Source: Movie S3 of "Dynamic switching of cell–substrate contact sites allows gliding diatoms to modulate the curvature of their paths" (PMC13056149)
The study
The authors track single cells of Craspedostauros australis, a raphid pennate diatom with a rigid silica cell wall. It glides on surfaces using adhesive strands secreted through slits in the wall (raphes), thought to be driven by an internal actomyosin system. They ask how a rigid cell without external appendages changes the shape of its path.

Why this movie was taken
It shows part of one cell's trajectory, used as the worked example for measuring motility. The cell, from a monoclonal culture, is in artificial seawater on hydrophobically coated glass, under even illumination and without chemical gradients. Brightfield, 4× objective, 1 frame per second; clock 0 to 410 s, scale bar 50 µm. Contrast was inverted and the image made binary, so the cell is white on black, with no fluorescent marker and no internal detail. Tracking was done in TrackMate by threshold detection; the magenta outline and line appear to be the detected cell and its track.

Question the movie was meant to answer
How do path curvature, speed and the angle between the cell's long axis and its direction of travel behave along one cell's path, and are they related?

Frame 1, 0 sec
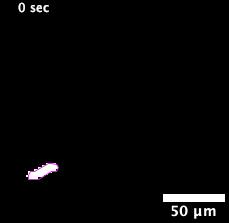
A single Craspedostauros australis cell lies on the glass, a pennate diatom boxed in a rigid silica frustule, so it can neither bend nor push out a protrusion to steer. In raphid diatoms generally, each valve carries a raphe slit with two branches, one on either side of a central nodule. Adhesive mucilage strands emerge through the slit and stick to the substrate, and myosin moving on actin bundles beneath the raphe is thought to pull them rearward, driving the cell forward. Travel should therefore roughly follow the raphe and the long axis, and either pole can lead. Turning has to come from something else, perhaps the raphe's own shape, where along it strands are attached, or unequal pulling or drag at different points. With even light and no chemical gradient, any turning here probably originates in the cell itself or its adhesion. Comparing path curvature, speed and the angle between body axis and travel tests how these are linked.

At the start the cell is a rod roughly 27 µm long and several µm wide, lying oblique, with no track behind it yet. One frame cannot show whether it is gliding, which pole leads, or which strands are attached, and the ragged outline is thresholding, not wall shape.

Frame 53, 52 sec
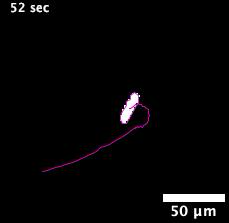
The cell breaks off fast, fairly straight gliding, nearly halts, and then turns tightly by swinging its rigid frustule around. Until 23 s it glides at about 3.6 µm/s with its axis only some 6–7° off its path, as expected if strands are pulled along the raphe. It then stops almost at once: from 23 to 27 s the centre moves at under 0.5 µm/s while the axis keeps tipping about 2° per second. Motion resumes, the frustule jerks nearly 20° between 29 and 30 s, and it goes on rotating counterclockwise at about 8° per second, roughly 190° between 26 and 52 s. The same pole keeps leading. The centre creeps at about 1.4 µm/s on an arc of roughly 10 µm radius, less than a cell length, with the rear swept more than twice as far as the front. The axis points 45–50° inside the curve at the height of the turn, easing to about 30° by 52 s.

High curvature, low speed and misalignment coincide here, but the halt comes first, so slowness is not just a result of turning. In an interference movie of another cell from this study, the rear contact lets go, gliding stalls, and the body then swings about the remaining contact. Probably something similar happens here, leaving off-centre traction that produces torque. A purely pinned pole would move the centre at right angles to the axis; the smaller angles suggest pivoting plus gliding. Strands are not visible.

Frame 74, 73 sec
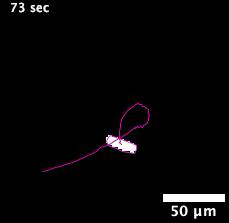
The cell leaves its tight turn for a gentler curve, then pivots again, with no reversal: the same pole still leads. From 52 to about 63 s the frustule rotates counterclockwise only about 3–4° per second and the centre follows an arc of roughly 25 µm radius. The axis comes back to about 20° off the path, yet speed stays near 1–1.7 µm/s, well below the initial glide. So straightening and realignment go together here, but speed does not recover with them.

After about 66 s rotation doubles, to 7–8° per second, and misalignment climbs to about 30–40°. The rear pole travels about twice as far as the leading pole, so the cell turns about a point nearer its front. Probably strands grip mainly under the leading half while the weakly held rear swings out. The leading pole meets the cell's own opening path at about 60 s, a few seconds before this second pivot, and the centre crosses at about 70 s. Residual mucilage could therefore have changed adhesion, but the first pivot needed no crossing.

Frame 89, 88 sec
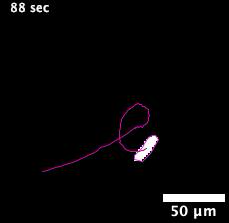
The cell keeps steering the same way, counterclockwise with the same pole leading, and by now its frustule has completed roughly one full turn since the first pivot began. The frustule rotates another 70° or so in 15 s. Rotation eases from about 7° to 4° per second, while the centre follows an arc of roughly 18 µm radius at about 1.5 µm/s. The axis still points inside the curve, near 30–35° off the path at first and about 20° by the end, so curvature and misalignment fall together while speed stays low.

The rear pole travels about 1.5 times as far as the leading pole. From these rates, the point moving straight along the axis lies some 7–8 µm ahead of centre, about the middle of the front half. This supports the guess that strands pull mainly under the leading half while the rear skids outward. Turning persists after the rear clears the old path, at about 75 s, weakening residual mucilage as the cause; a lasting asymmetry in strand attachment or raphe shape fits better.

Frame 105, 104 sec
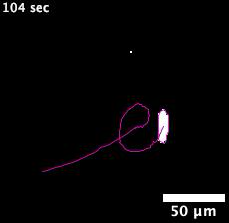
The cell is easing out of its tight turn, still steering counterclockwise with the same pole leading. Frustule rotation falls to about 2.5° per second, roughly 40° in 16 s, and the centre follows an arc of roughly 30–35 µm radius. The axis goes from about 20° to 15° inside the path, so the path straightens as misalignment falls, though the axis remains well off the 6° of the first glide.

The two poles now travel more nearly equal distances, about 22 µm for the front and 27 µm for the rear. The leading pole moves within about 5–7° of the cell's axis while the rear slips outward at about 35° to it, which supports traction near the front dragging a weakly held rear. Probably more of the strand pull is now spent on gliding than on torque, though attachment cannot be seen.

Speed does not follow curvature step by step: the centre slows from about 1.5 to 1 µm/s at 98–101 s, then reaches about 1.8 µm/s in the last 3 s. That burst could reflect release of a resisting strand or renewed motor pull, but it is brief.

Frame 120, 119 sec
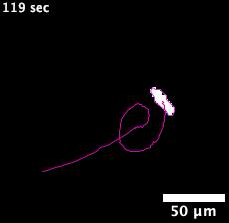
The cell has stopped easing out of its turn and holds a moderate counterclockwise curve, with the same pole leading and no reversal. Its frustule rotates another 40° or so in 15 s, at about 2.7° per second, while the centre follows an arc of roughly 30 µm radius. The axis stays about 15–20° inside the path. The burst before 104 s did not last: mean speed is about 1.4 µm/s, close to that in the tighter 73–88 s turn. Curvature therefore tracks misalignment here better than it tracks speed.

The leading pole still moves nearly along the axis while the rear slips outward by about 35°, and the point moving straight along the axis lies roughly 9–10 µm ahead of centre. If that point stays fixed, simple geometry makes greater misalignment produce a tighter curve. Its persistence in the front half strengthens the guess that strands grip mainly there, though unequal drag could do the same.

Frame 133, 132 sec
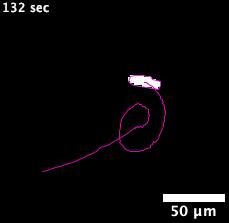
The cell keeps gliding round a moderate counterclockwise arc with the same pole leading, a third interval with nearly the same steering. Its frustule rotates another 35–40° in 13 s, averaging almost 3° per second and probably fastest after 128 s, while the centre follows an arc of roughly 30–35 µm radius. The axis averages about 15° inside the path, too noisy to show how misalignment changes within the interval. Speed rises slightly, from about 1.4 to 1.6–1.7 µm/s, without the curve opening, so speed again looks only loosely tied to curvature.

The leading pole still moves within about 10° of the axis while the rear slips outward by roughly 35°. The point moving straight along the axis remains about 9–10 µm ahead of centre, consistent with a lasting grip near the front. The cell is now outside its first loop, on glass its track has not touched, so old mucilage is an unlikely cause. Persistent off-centre traction, raphe geometry or unequal drag all remain possible.

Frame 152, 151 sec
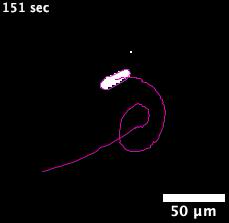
The cell is still steering counterclockwise with the same pole leading, but its body is coming back toward alignment with its path. The frustule rotates another 35–40° in 19 s, about 2° per second, while the centre follows an arc averaging roughly 30–35 µm radius. Misalignment falls from about 20° to roughly 10° by the end.

Speed dips from about 1.5 to 1.0–1.2 µm/s during 135–147 s, then reaches roughly 1.7 µm/s in the last 3 s. During the dip the frustule also rotates more slowly, at about 1.6° per second, while the path goes on bending, so body and path come closer to the same direction. The path curves moderately more tightly then, but no sharp pivot follows, so slowing alone does not produce one. The late speed-up coincides with better alignment, but is too brief to establish a link.

The leading pole still moves nearly along the axis while the rear slips outward by about 30°, consistent with grip near the front. Better alignment late on could mean that strands are engaging farther back or that torque is easing; neither can be seen here.

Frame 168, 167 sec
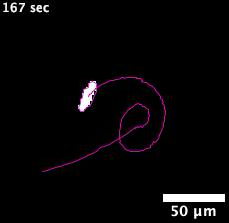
The cell does not go back to straight gliding. It keeps steering counterclockwise with the same pole leading, and its frustule has now turned about one and a half times since the first pivot. The axis rotates another 40° or so in 16 s, about 2.4° per second, while the centre covers 26 µm along an arc of roughly 40 µm radius. The axis stays about 10–20° inside the path, so the late realignment in the last interval did not end the turn.

Speed averages about 1.6 µm/s without a clear trend, still less than half that of the opening glide even though misalignment is now modest. Being off-axis therefore cannot alone explain the slow gliding; fewer engaged motors or stickier strands are possible.

The leading pole again moves within about 5° of the axis while the rear slips outward by some 30°, placing the point that follows the axis about 9 µm ahead of centre. That point has barely shifted over several intervals, consistent with lasting grip or guidance near the front, though strands remain unseen.

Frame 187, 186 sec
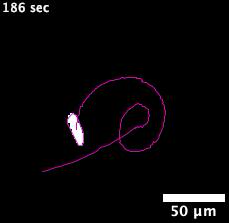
The cell keeps steering counterclockwise with the same pole leading, holding its broad arc rather than widening it further or returning to straight gliding. Its frustule rotates another 40–45° in 19 s, about 2.3° per second, while the centre covers roughly 28 µm on an arc of about 40 µm radius, the same as in the last interval. Misalignment averages about 15°, and speed stays near 1.5 µm/s. Since the 73–88 s turn, radius has more than doubled and misalignment has fallen from an average near 25–30°, with speed almost unchanged, so between these stretches curvature is linked to body angle more than to speed.

The leading pole still follows the axis within about 5° while the rear slips outward by some 30°, keeping the point that follows the axis about 10 µm ahead of centre. Near 176 s the path bends briefly while the body rotates smoothly, perhaps from uneven strand grip or release, or centroid error. The leading pole is now about 10 µm from its opening track, where residual mucilage could matter.

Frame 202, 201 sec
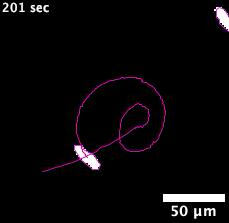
The cell glides across its own opening track without reversing or changing its steering much. The leading pole reaches the old path at about 191 s, and the centre arrives there by 201 s. The frustule rotates about 30° counterclockwise, near 2° per second and perhaps a little slower after 194 s, while the centre follows an arc of roughly 45 µm radius with the axis about 13° inside the path. Mean speed stays near 1.6 µm/s, but it rises to about 2.1 µm/s during 188–194 s and falls to about 1.2 µm/s during 194–199 s, slowest at 196–198 s. Residual mucilage could cause that brief slowing once the front half is across, but it neither pivots the cell nor draws it along the old track, so old mucilage looks a weak steering cue.

The rear still slips outward by somewhat under 30°, much as before, so the grip probably stays toward the front.

A second cell enters from about 194 s, some 150 µm away, gliding at roughly 2.5–3 µm/s approximately along its axis. Faster gliding is therefore possible on this glass, so the tracked cell's slowness probably reflects its own motors or local adhesion.

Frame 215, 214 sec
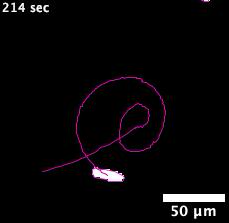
The crossing leaves no lasting mark on the cell's steering: it goes on turning counterclockwise with the same pole leading. Its frustule rotates about 30° in 13 s, slowly at first and then at roughly 2.5° per second. The centre advances about 22 µm on an arc of roughly 45 µm radius, and the axis stays about 13–15° inside the path, as it did during the crossing. Mean speed, about 1.7 µm/s, has recovered from the brief slowing before 199 s, so speed changed around the old track more than curvature or body angle did.

The leading pole still moves within about 5° of the axis, while the rear slips outward by nearly 30°. This suggests continuing torque with the main grip ahead of centre, though strands are unseen. Turning continues once the rear clears the old track, around 207–208 s, so mucilage there is not needed to sustain it.

The second cell leaves at roughly 2–3 µm/s without comparable turning in its short visible stretch, so persistent turning probably reflects this cell's own raphe or adhesion.

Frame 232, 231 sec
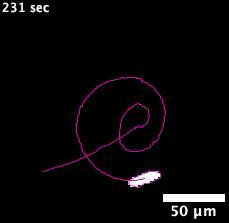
The cell keeps a steady, gentle counterclockwise arc with the same pole leading, now on glass its track has not touched. Its frustule turns about 30° in 17 s, close to 2° per second throughout, and the centre covers some 30 µm on an arc of roughly 45 µm radius. Misalignment eases from about 15–20° to near 10°. Mean speed is about 1.7 µm/s, reaching perhaps 2 µm/s in the last 3 s, too briefly to call a recovery.

The frustule has now turned nearly twice since the first pivot, so the cell points almost as it did during its opening glide, yet travels at about half that speed. Heading relative to the surroundings, such as along a slow flow, therefore does not explain the slowdown; altered motor pull or strand drag is more likely.

The leading pole follows the axis within about 5° while the rear slips outward by some 20°. The point moving along the axis stays about 9 µm ahead of centre, still consistent with grip near the front.

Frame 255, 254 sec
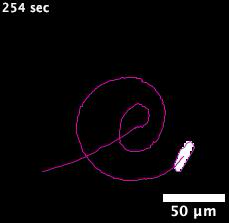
The cell holds its broad counterclockwise arc with the same pole leading, but its gliding gradually picks up. The burst before 231 s fades to about 1.3 µm/s. Centre speed then climbs fairly steadily to about 2 µm/s by 254 s, still well below the opening 3.5 µm/s. Over 20 s this is more than flicker, and probably means more myosin pulling or strands releasing more easily.

The frustule turns about 45° in 23 s, roughly 2° per second with no matching rise, while the centre covers 38 µm on an arc of 45–50 µm radius. The axis stays about 10–20° inside the path. Faster gliding at unchanged rotation should open the curve slightly, but any widening is within the scatter. Propulsion and turning can thus vary partly independently.

The leading pole again follows the axis within about 5° while the rear slips outward by some 25°, still consistent with grip or guidance near the front.

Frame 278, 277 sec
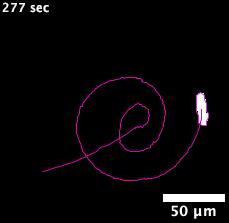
The cell opens its spiral further and comes nearly into line with its path, with the same pole leading. Its frustule turns only about 30° counterclockwise in 23 s, slowing from roughly 1.5 to 1.1° per second, against the 2° per second of recent intervals. The centre covers about 41 µm on an arc of roughly 55–60 µm radius, and the axis goes from about 13° inside the path to about 5°. Curvature and misalignment thus fall together again.

Speed does not follow them. The recovery to about 2 µm/s holds until around 266 s, then fades to perhaps 1.1 µm/s over the last 4 s, just as the body is best aligned. A few seconds is brief, but it fits the view that propulsion and turning are partly independent. Rising strand drag or weaker myosin pull could slow the cell without adding torque.

The leading pole still follows the axis within about 5° while the rear slips outward by some 20°, consistent with grip or guidance near the front.

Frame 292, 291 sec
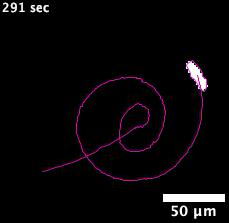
The cell picks up speed again without tightening its turn, and its counterclockwise spiral opens a little more, with the same pole leading. The slowing just before 277 s did not last: the centre covers about 27 µm in 14 s, near 2 µm/s, so strand drag or a lull in myosin pull was probably brief. The frustule turns only about 20–25°, roughly 1.6° per second, giving an arc of about 65–70 µm radius. Misalignment stays near 10°.

The leading pole still moves within a few degrees of the axis while the rear slips outward by some 15–20°, placing the point that follows the axis about 10–11 µm ahead of centre, much as before.

Since the first pivot, radius has grown severalfold in a frustule that cannot change shape. Fixed raphe shape alone therefore cannot set curvature; something variable must contribute, probably which raphe portions engage strands or how the rear resists.

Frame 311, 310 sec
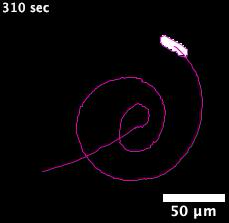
The cell hesitates, then regains its pace, without losing its gentle counterclockwise arc or changing its leading pole. Its centre creeps at roughly 0.7–1.2 µm/s until about 297 s, then glides at close to 2 µm/s. Over 19 s it covers some 31 µm while the frustule turns nearly 30°, an arc of about 60 µm radius, so the spiral is no longer clearly widening.

Rotation also appears slow during the lull and quicker afterward, leaving the turn per micrometre about the same, though a few degrees of axis noise make this tentative. This refines the earlier idea that propulsion and turning are independent: speed and curvature may be separable because slower gliding slows rotation too. Motor pull or strand drag could set the pace, while where strands grip sets the path.

Misalignment stays near 5–10°. The leading pole moves within about 5° of the axis and the rear slips outward by 15–20°, still consistent with grip ahead of centre.

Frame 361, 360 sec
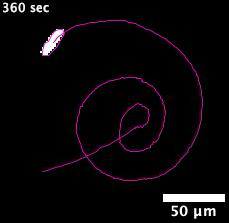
The cell now glides steadily at about 2.1 µm/s, its best-sustained pace since the opening run, on the same counterclockwise spiral with the same pole leading. Its centre covers roughly 107 µm in 50 s with no lull like that before 297 s, perhaps rising to 2.3 µm/s after 343 s. Probably motor pull and strand release are now better balanced, though neither is visible.

The frustule turns about 85° overall, on an arc averaging some 70 µm radius, but unevenly. Until 343 s it rotates near 1.5° per second; afterward, near 2° per second, and the path bends more tightly from about 350 s. Speed does not fall as the curve tightens. Turning per micrometre therefore varies, weakening my suggestion that it stays fixed while pace alone changes.

Misalignment averages 5–10°, too noisy to show whether it rises with this late bend. The leading pole stays within about 5° of the axis and the rear slips outward by some 15°, still consistent with grip ahead of centre.

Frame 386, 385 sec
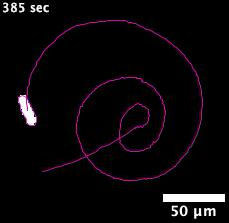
The cell reaches its fastest gliding since the opening run while holding its counterclockwise curve, with the same pole leading. Its centre covers about 61 µm in 25 s, a steady 2.4 µm/s, dipping only to about 2.2 µm/s in the last 5 s. The frustule turns 55° or so, just over 2° per second until about 380 s and then nearer 3° per second, on an arc averaging roughly 60 µm radius. The axis stays about 10–14° inside the path. The path itself bends more sharply along with the body in those last seconds, so steering torque probably rises briefly.

One coil earlier, near 186 s, the cell passed through nearly the same heading, turning at about the same 2.3° per second but gliding at only 1.5 µm/s on a radius of about 40 µm. Much of the widening between those two passes is therefore faster gliding at similar rotation, so my earlier emphasis on body angle over speed was too strong. Probably net propulsion has recovered while steering torque and drag still balance at a similar rotation rate.

The leading pole follows the axis within about 5° while the rear slips outward by some 20°, consistent with grip or guidance near the front.

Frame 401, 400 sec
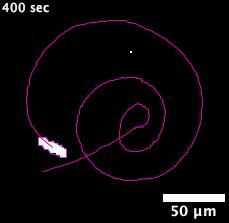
The cell tightens its counterclockwise turn without slowing, and the same pole still leads. Its centre covers about 37 µm in 15 s, near 2.5 µm/s, while the frustule rotates roughly 40°. The turning comes mainly as a pulse: a little over 3° per second, in path as well as body, until about 390 s, then easing back to just over 2° per second. The arc averages some 50 µm radius and is nearer 40 µm during the pulse. Unlike the first pivot, tighter turning here costs no speed, so steering torque probably rose briefly while net propulsion held.

The body swings only slightly farther off its path, about 15° during the pulse and 10° by the end, so misalignment again rises and falls with curvature. The leading pole follows the axis within a few degrees and the rear slips outward by some 20–25°. The point following the axis stays about 10–11 µm ahead of centre, still consistent with grip or guidance near the front.

The leading pole is still several µm short of the opening track, so contact with old mucilage is unlikely to explain the tightening.

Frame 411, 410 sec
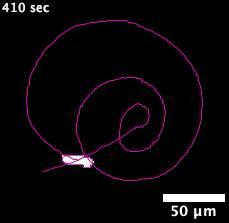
The cell glides over its own opening track with the same pole leading, and its counterclockwise turn eases slightly rather than tightening further. The leading pole reaches the old path around 403–405 s, and by 410 s the frustule lies across it. There is no pivot, reversal or clear slowing, again making old mucilage a weak steering cue.

The centre covers about 23 µm in 10 s, near 2.3 µm/s, while the axis turns some 20°. That is roughly 2° per second on an arc of about 65 µm radius, with the axis perhaps 10° inside the path.

At nearly this heading one coil earlier, near 218 s, rotation was similar but speed was 1.7 µm/s and radius 45–50 µm, so faster gliding again explains much of the wider curve. After nearly three turns, misalignment accompanied the tightest bends, whereas speed was low both in tight turns and on gentle arcs. Probably strand placement sets torque while motor pull and drag set pace, but one cell without visible strands cannot prove it.

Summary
*Craspedostauros* cannot bend its silica frustule, so it steers by turning the whole rigid body. In raphid diatoms, myosin on actin beneath the raphe is thought to pull adhesive strands rearward. Off-centre grip or uneven drag would add torque, though neither is visible here. The cell first glides fairly straight at about 3.6 µm/s until 23 s, then nearly halts for some 4–5 s. It then pivots about 190° (26–52 s) while its centre creeps at about 1.4 µm/s around a 10 µm radius. A second sharp turn begins at about 66 s and eases by 88 s. From then on it spirals outward counterclockwise, with the same pole leading and no reversal. The radius grows unevenly to about 30 µm (88–132 s), 40–45 µm (around 150–214 s) and 50–75 µm (after 231 s). Speed stays near 1.5 µm/s until about 230 s, then recovers with lulls to about 2.4 µm/s (343–410 s). After the first pivot began, the cell makes nearly three turns.

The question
All three are related along this path, curvature and misalignment most closely: the axis lies 45–50° off the path in the first pivot, 30–40° in the second, about 15° on the 30–40 µm arcs, and 6–12° on the opening run and outer coil. Their rank correlation is about 0.9. Speed falls as curvature rises, more loosely (about −0.7). In five other benthic species, straighter glides are likewise faster (PMC11962607). The link is not step by step: the cell halts before it pivots, slows on gentle arcs (273–277 and 291–297 s), and tightens around 380–390 s without clear slowing. The shared trend partly reflects slow drift along one path, curvature and body angle are tied by geometry, and one cell cannot establish cause.

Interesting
1. After about 90 s the frustule mostly turns at 1.5–3° per second with no relation to speed, while speed rises from 1.4 to 2.4 µm/s, which accounts for much of the spiral's opening. Torque and propulsion may be partly separate. I am moderately confident of the pattern, less of the cause. In this species some myosins can move in opposite directions in the two halves of slow cells (PMC11420354), so opposed pulling is another possible cause of slowness. Tracking many cells during mild actin or myosin inhibition would test this.

2. On the broad arcs the leading pole follows the body axis while the rear slips outward, placing the guiding point in the front half: about 7–8 µm ahead of centre in the pivots and apparently 9–12 µm later. A constant 4–5° offset between axis and path would reduce this to one fixed point 6–7 µm ahead throughout. Interference movies of other cells in this study show straight gliding on both halves and sharp turning on one, and rear contact is lost before a stall and swing much like this cell's. The half left in contact can also be the trailing one, so front-half grip here is an inference from motion. The motion is clear, the grip probable; interference imaging of a cell spiralling like this one would settle it.

3. The cell crosses its own opening track three times (leading pole at about 60, 191 and 404 s). Only the first crossing precedes a pivot, the second brings at most a brief slowing, and the cell never follows the old track. Residual mucilage may be a weak cue, though trails are unseen and confidence is low. Stained trails and many crossings, compared with clean glass, would test this.

